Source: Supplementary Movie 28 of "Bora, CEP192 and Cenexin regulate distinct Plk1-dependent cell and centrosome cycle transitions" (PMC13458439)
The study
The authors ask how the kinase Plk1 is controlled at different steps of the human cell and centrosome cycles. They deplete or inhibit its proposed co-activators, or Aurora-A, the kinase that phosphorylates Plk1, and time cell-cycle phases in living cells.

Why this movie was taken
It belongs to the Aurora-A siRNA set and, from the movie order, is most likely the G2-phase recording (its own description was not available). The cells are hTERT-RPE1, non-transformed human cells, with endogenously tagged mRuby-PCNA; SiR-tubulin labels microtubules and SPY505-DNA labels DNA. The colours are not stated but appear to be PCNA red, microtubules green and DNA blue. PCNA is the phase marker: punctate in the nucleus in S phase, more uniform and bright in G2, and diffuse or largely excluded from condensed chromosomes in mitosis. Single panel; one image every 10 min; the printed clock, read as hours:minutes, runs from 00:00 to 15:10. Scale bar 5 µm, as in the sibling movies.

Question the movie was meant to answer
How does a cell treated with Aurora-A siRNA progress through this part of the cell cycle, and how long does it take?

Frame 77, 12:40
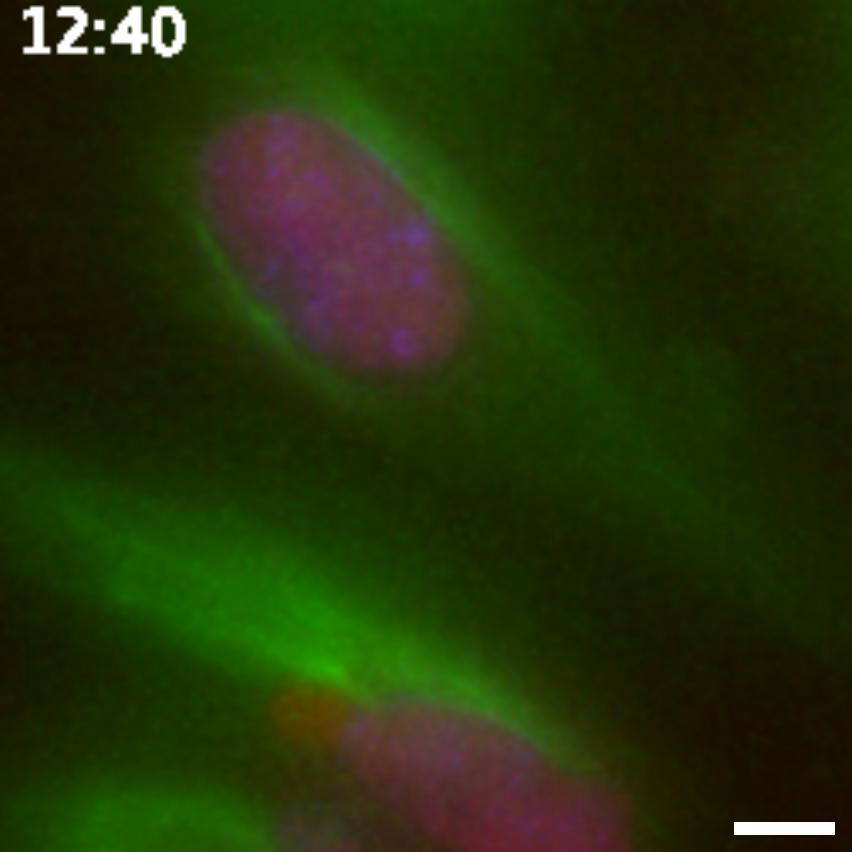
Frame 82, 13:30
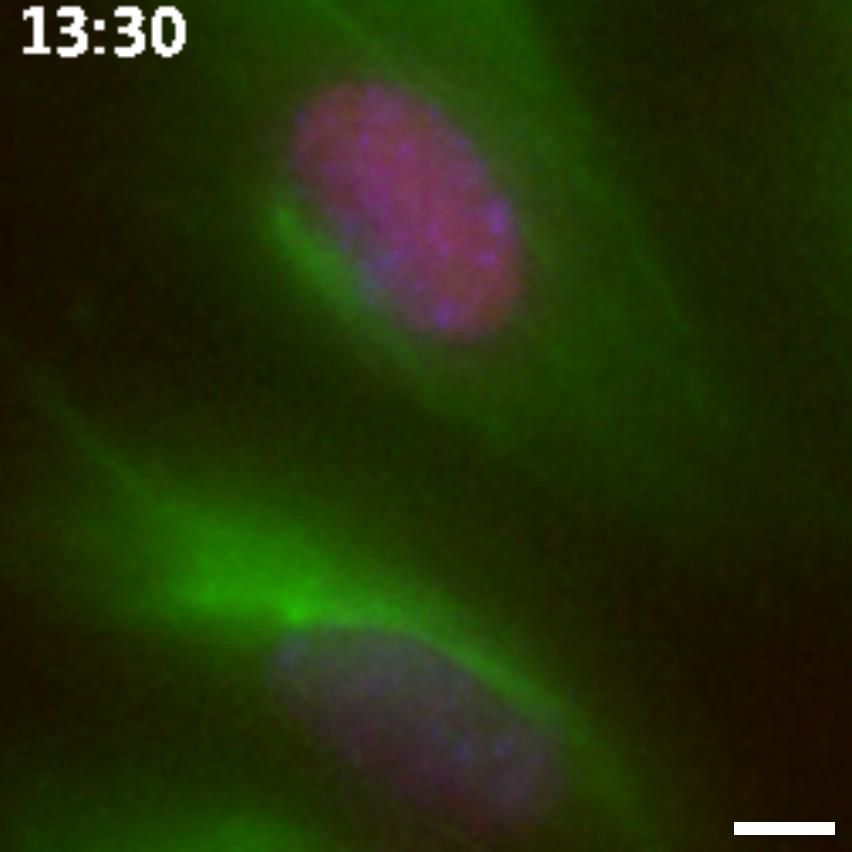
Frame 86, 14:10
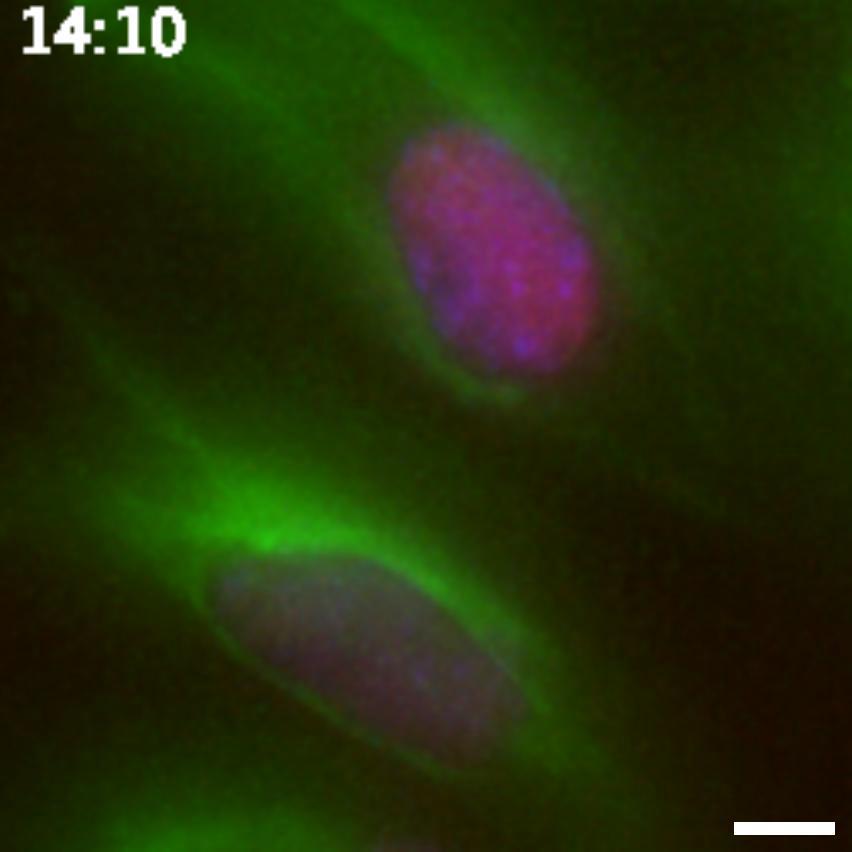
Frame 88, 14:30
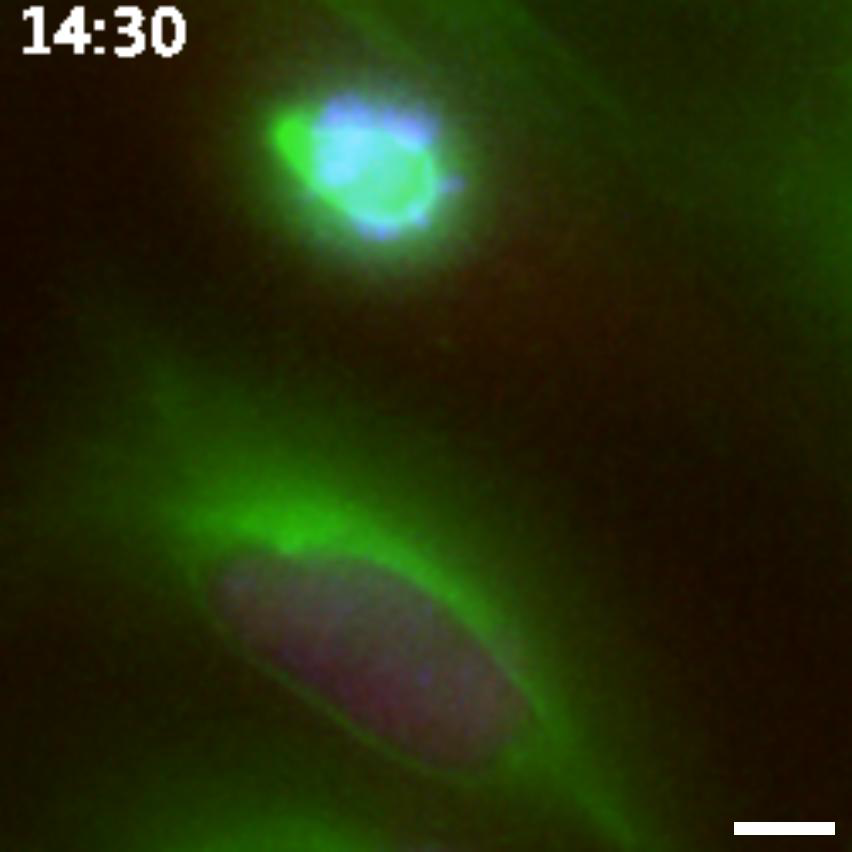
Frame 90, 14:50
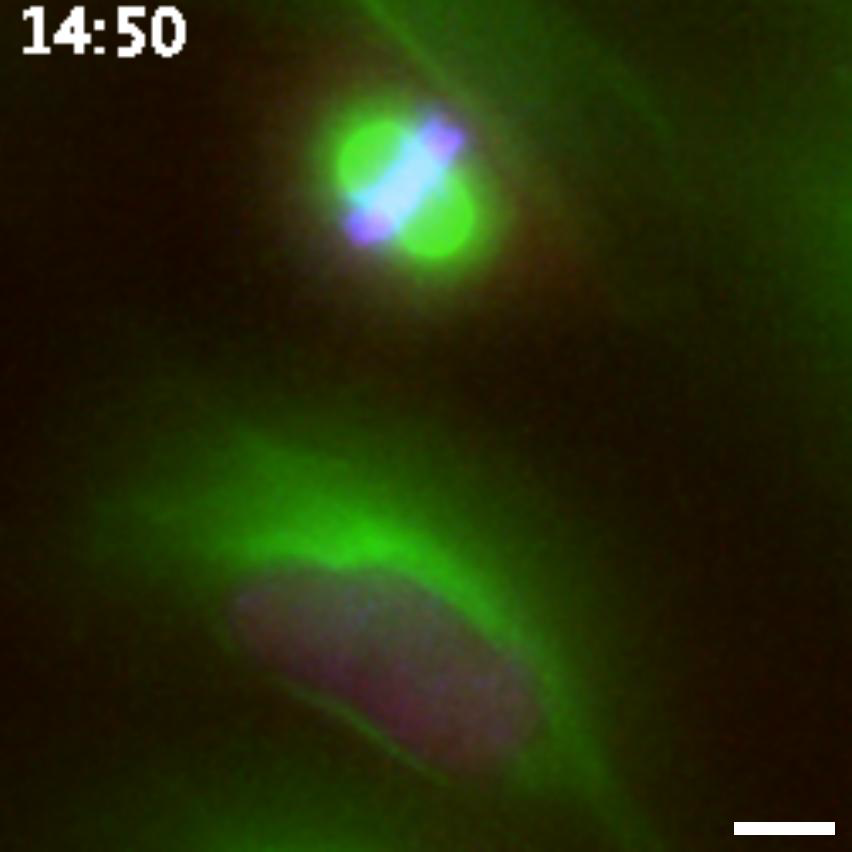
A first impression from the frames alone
An uncondensed interphase nucleus suddenly loses much of its PCNA, then partly regains it: probable rupture and repair. Seen: at 12:40 the nucleus is PCNA-rich. By 12:50-13:00 its PCNA has fallen by about half, while its DNA stays smooth and uncondensed and its outline stays intact. A PCNA-rich, DNA-poor bleb at its tip vanishes in the same step, and nuclear PCNA then climbs until the end. Established: abrupt loss of a soluble nuclear protein without chromatin condensation is a hallmark of interphase envelope rupture, and recovery reflects resealing and re-import. Inference: this cell ruptures and repairs over about 2 h. Fragile envelopes could be an overlooked effect of the siRNA, of abnormal earlier mitoses or of crowding. Rupture can also cause DNA damage, which would confound G2 timing in the same culture. Mitosis, bleaching and departure of an overlapping cell fit less well.

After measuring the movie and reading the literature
One interphase nucleus bursts, leaks PCNA, partly refills
In one untracked neighbouring cell, a non-dividing nucleus with a PCNA-filled blister lost about half its PCNA within ten minutes as the blister vanished and PCNA appeared in the cytoplasm, then slowly and incompletely refilled over more than two hours.

No envelope or NLS marker, z-stack or full culture field is available, so the membrane hole, its resealing and its cause are untested. What follows rests on one event in one neighbouring nucleus.

That nucleus is in interphase: smooth DNA and diffuse PCNA under a microtubule bundle. Over at least 90 min a knob grows from its tip, containing PCNA but almost no DNA, the look of a nuclear bleb. Between 12:40 and 12:50 the knob vanishes and nuclear PCNA falls 52-54% in one step, with DNA intensity and texture unchanged. The tracked cell does not change in that step, which argues strongly against bleaching and display scaling. The first reader named a matching cytoplasmic gain as decisive: a patch of this cell's cytoplasm gains about 6 grey levels over background in the same frame, as a cell-shaped haze. Nuclear PCNA then rises every frame, from 46% to 72% in 140 min. No condensation or spindle follows.

Several measurements weaken this. PCNA was already slipping from 94.6 to 86.6 before the step; a patch nearer the nucleus fell, probably from lost glare; the tracked nucleus also brightened during the recovery; and the cytoplasmic decline coincides with falling tubulin in a moving patch. The sudden loss survives all of these; the return of PCNA from cytoplasm to nucleus is less secure. I judge rupture with refilling about 93% likely. Published ruptures usually reseal within minutes, so the long refilling does not measure repair. Slow import, new synthesis or repeated leakage could explain it.

The claim about Aurora-A siRNA does not stand. There is 1 event in this movie, 0 in siControl G2, 0 in the other siAurora-A movie, and no accepted event in siPlk1, siCyclin A2 or siBora G2, where masks were weak and flags were not each inspected. With fields chosen by the authors, no rate follows.

The paper passages found do not mention interphase rupture, and Fig. 5C crops to the tracked nucleus. Fig. 3A uses PCNA fading at envelope breakdown as the mitosis mark, so confusion is conceivable with PCNA alone; none was observed, and DNA and tubulin would expose it here. Bleb rupture, leakage and recovery are well known, including leakage in non-transformed cells. What remains is a clear single example seen with endogenous PCNA in RPE1. The next test is to count PCNA drops with steady DNA in all cells of the full control and siAurora-A recordings.

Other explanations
Mitotic entry: about 1%. PCNA falls as in mitosis, but DNA stays uncondensed, the outline persists to frame 92, and no spindle forms.
Focus loss or z shift: about 2%. For: no z data. Against: DNA mean and texture constant while red alone halves, and cytoplasmic red rises.
Bleaching or display scaling: under 1%. The tracked nucleus is unchanged in the step.
Departure of an overlapping PCNA-rich cell: about 2%. For: the red knob extends beyond the DNA. Against: bright PCNA otherwise fills the DNA outline, no other nucleus leaves, DNA does not drop.
PCNA degradation or S/G2 change: about 2%. For: slow prior decline. Against: neither predicts a one-step fall with a cytoplasmic rise and loss of a bleb.
Debris as trigger: green specks at frames 75-76, one overlying this nucleus at 76, precede the loss. Coincidence or contact cannot be separated; it would be a cause of rupture, not an alternative.

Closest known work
Nearest opened: PMC10933478 (opening section). Same: rapid interphase loss of a nuclear reporter, blebbing at lamina gaps, recovery after repair. Differs: GFP-NLS, U2OS with lamin B1 knockdown, 3-min imaging; rupture usually repaired within minutes. My Aurora and Plk1 search terms gave no match there, but neither did 'minutes', which the text contains, so that search proves nothing.
PMC12669966 (passages): DNA-poor blebs commonly rupture, shown by NLS-GFP. Same bleb and rupture order; different cells and reporter.
PMC13761373 (abstract and one passage): blebs mostly form first, then rupture; some are reabsorbed. No PCNA.
PMC9617480 (passages): NLS reporter leaks after laser rupture, also in non-malignant lines (BJ-5ta, MCF10A); spontaneous leakage reported under normal conditions. So rupture in non-transformed cells is not new.
PMC8657813 and PMC5464964 (search abstracts only): interphase rupture repair; endogenous PCNA reporter.
What is left as new: only that the event is read out by endogenous mRuby-PCNA in an RPE1 cell of this recording. No hit linked Aurora-A loss with interphase rupture.

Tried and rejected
First cross-movie scan returned no output and was rerun at half size: 1 flag in main (the known event), 0 in siControl G2, 0 in siAurora-A S. siPlk1 gave 7 flags, from merged or low-solidity masks; siCyclin A2 gave 5, all at frame 2 across the field; siBora gave 3 (two at frame 87 in different objects, one at frame 102), in a field with rounded, condensed bright cells. None was accepted, but none was checked frame by frame, so a rupture hidden there is not excluded. A PCNA-poor nucleus in siAurora-A S was followed and shows no abrupt drop while in view; it could have lost PCNA before entering. The near-nucleus cytoplasm patch fell rather than rose and was set aside as glare. No mass balance was attempted, as cell area and depth are unknown.

